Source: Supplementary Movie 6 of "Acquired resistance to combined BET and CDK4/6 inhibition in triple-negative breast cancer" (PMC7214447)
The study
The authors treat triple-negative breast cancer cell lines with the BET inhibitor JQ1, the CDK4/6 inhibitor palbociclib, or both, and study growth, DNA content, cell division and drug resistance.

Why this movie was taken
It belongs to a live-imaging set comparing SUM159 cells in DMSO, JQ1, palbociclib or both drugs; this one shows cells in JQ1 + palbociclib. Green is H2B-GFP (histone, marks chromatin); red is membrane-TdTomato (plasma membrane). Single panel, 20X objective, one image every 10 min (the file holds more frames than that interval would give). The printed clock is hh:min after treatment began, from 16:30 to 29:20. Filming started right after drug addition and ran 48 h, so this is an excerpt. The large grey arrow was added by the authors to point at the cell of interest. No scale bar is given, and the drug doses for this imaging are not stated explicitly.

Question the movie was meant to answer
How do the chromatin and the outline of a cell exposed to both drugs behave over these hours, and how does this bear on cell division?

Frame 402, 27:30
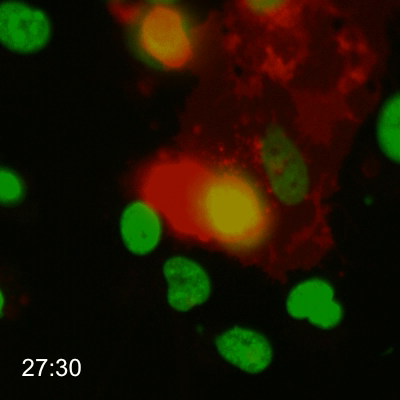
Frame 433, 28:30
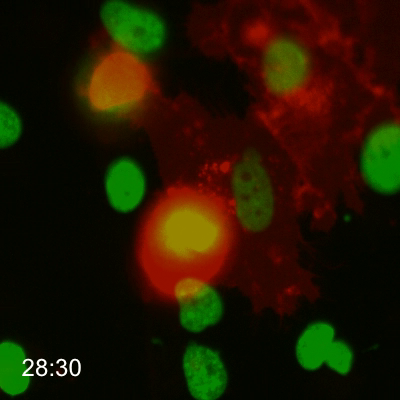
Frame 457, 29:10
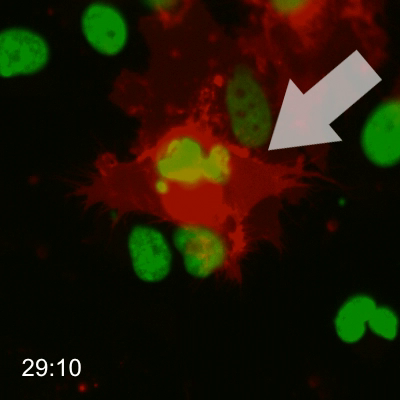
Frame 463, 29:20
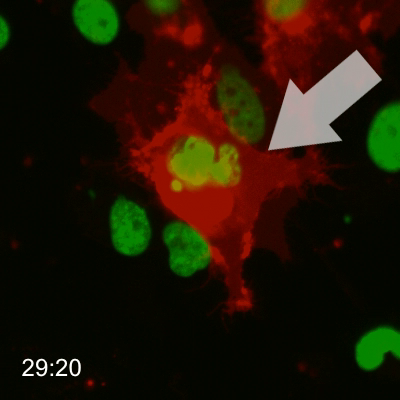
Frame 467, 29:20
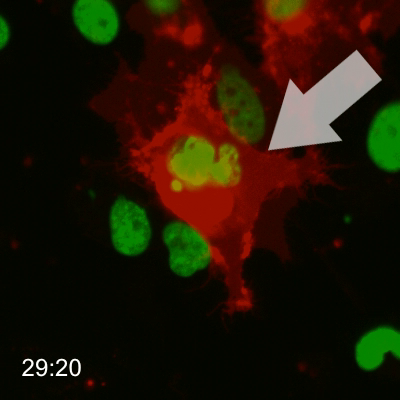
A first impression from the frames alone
One-sided elongation with all visible chromatin at one end, reversed and followed by more than an hour without spreading. Seen: after about 100 min rounded, and just after the H2B-GFP mass becomes angular with one straight edge (27:10), the cell stretches to nearly twice its width by 27:30. All visible chromatin lies at one end and a chromatin-free, membrane-rich body at the other. The body is drawn back by 27:40, but the cell stays unspread until about 28:50. Known: cells forced to exit mitosis with a monopolar spindle can polarise, with chromosomes at one end and a contractile cortex on the other side (monopolar cytokinesis). Inference: this could be such an attempt, a failed bipolar cleavage, or cortical instability without mitotic exit. The long delay before re-spreading is odd if this moment was the exit. It adds a cortical step that a simple karyokinesis failure does not predict.

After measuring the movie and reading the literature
Brief one-sided stretch of a rounded drugged cell
One breast cancer cell given two drugs, rounded up as if to divide, stretched at a single 10-minute time point with its one lump of chromatin at one end, pulled its empty end back, and stayed rounded for about 90 minutes more before flattening undivided; this movie cannot tell why it stretched.

First the limits: this is one cell, with the full stretch at one time point, and 0 of 5 other movies repeat it (Movie 2 unmeasurable). No spindle, cortex or cyclin marker exists, so the cause cannot be tested.

A cell in JQ1 plus palbociclib rounds up at about 25:30-25:40 and flattens at about 29:00-29:10 with a lobed nucleus, undivided. In between, the stretch is real. Duplicates removed, it is a single 10-min sample at 27:30. Length over width goes from 1.13 to 1.79 and back to 1.11, and chromatin lies 0.54 radii off centre, against at most 0.22 earlier in the rounded phase. Length grew only about 19%. The empty end has no chromatin signal, while the same display shows two masses in the sister movie. Red is clipped over the whole cell, so a membrane-rich or contractile cortex cannot be judged.

Is it monopolar cytokinesis? In HeLa cells forced out of mitosis, DNA moves to one side, the far cortex concentrates Aurora B and pERM, and furrowing can follow. Here the shape reverses in 10 min, the axis turns by about a right angle, no furrow forms, and chromatin stays one unlobed mass for 90 min. Measured against neighbour nuclei, the chromatin end jumped 62 px and the cell 36 px, then the body caught up. But the cell had moved 31 px the opposite way 20 min before, so net travel was about 18 px. This fits shape instability and shifting among neighbours better than a committed exit or true migration; that is inference, and the 27:30 sample remains an outlier.

In Movie 5, same drugs, a cell stretches to 1.98 with two masses, rejoins within about 20 min, and re-rounds before spreading. A stretch of this size and a long delay therefore also fit a failed bipolar split, though no split is seen here. In Movie 4, JQ1 alone, chromatin goes one-sided at 34:00-34:20 with little elongation and the cell spreads at once.

The paper reports undivided return to interphase, not the stretch; Fig 5f plots phase lengths only, and the supplementary legend openings and pages checked concern other experiments.

Verdict: observation confirmed with corrections, cause undetermined. Instability or shifting about 45%, failed bipolar split 22%, monopolar attempt 15%, neighbour push 15%, artefact 3%. Interest is low.

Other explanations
Failed bipolar anaphase with masses superimposed or rejoined between samples, about 22% (count in this arm: 1 of 2 focal cells, Movie 5, visibly split and rejoined). For: Movie 5 reached 1.98 with pieces of 591 and 631 px at 30:10, had one merged mass and aspect ratio 1.41 at 30:30, re-rounded at 31:00 and spread later, so both the size of stretch and the delay fit. Against: no two masses in any frame here, no furrow, offset 0.54 against 0.03-0.14. Only 4 z-steps of 0.5 um, though blur should show a lateral mass.
Monopolar-type cytokinesis attempt, about 15%. For: one mass at one end, tapered empty body, angular mass just before. Against: reversal in 10 min, direction not held, no furrow, no lobing or spreading for 90 min. The one movie with one-sided chromatin just before exit (Movie 4) spread within about 10 min.
Push or drag by neighbours, about 15%. For: nuclei of membrane-dim cells touch the body and it lies on the flat neighbour. Against: between 27:20 and 27:30 the reference neighbours kept their spacing to 1.2 px while the cell moved 36 px. But those neighbours' outlines are invisible, so pushing is not excluded.
Artefact or tilt alone, about 3%: defocus could shift chromatin but not give 24% narrowing while neighbouring nuclei keep their shape.

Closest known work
Nearest: PMC8490981 (opened): HeLa cells held by the Eg5 inhibitor STLC and forced out with a Cdk1 inhibitor; DNA moves to one side while Aurora B and pERM concentrate at the opposite cortex. Same: undivided chromatin at one side of a polarised round cell. Differs: induced exit with known spindle and labelled cortex; here unforced, reversed in 10 min, no markers. Left as new: one unlabelled example of similar geometry during a JQ1 + palbociclib block, far too little to claim the same process.
PMC3672163 (opened): monopolar cytokinesis in HeLa needs MKlp2-Aurora B at the cortex, with furrowing; no furrow here.
PMC7214447 (source, opened): undivided return to interphase in this arm; no shape event. It cites direct suppression of Aurora kinase by JQ1, which if anything argues against Aurora-B-dependent polarisation (inference).
PMC6395754 (abstract only): Cdk1-DIAPH1 maintains metaphase cortical tension; a possible but untested source of instability.
PMC5177604 (abstract only): local ECT2 targeting gives unilateral furrowing; no furrow here.

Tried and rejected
Second chromatin set at the empty end: not found, Movie 5 as positive control. Furrow: none; the Movie 5 split dips 62-53-62 px by the same profile. Splice artefact: rejected. Net migration: not supported, about 18 px over 27:00-27:40, although single steps are large. Steps with one reference match (25:40, 25:50, 27:20, 28:30, 29:00) are unreliable and not used. Cortical asymmetry and condensation timing: untestable, clipped. Movie 4 outline merged with neighbours; redone by watershed, adequate to 34:00, imperfect after. Movie 2 outlines and Movie 3 after spreading not used. Fig 5e clock labels do not match the Movie 5 clock (two masses at 30.8 versus 30:10).

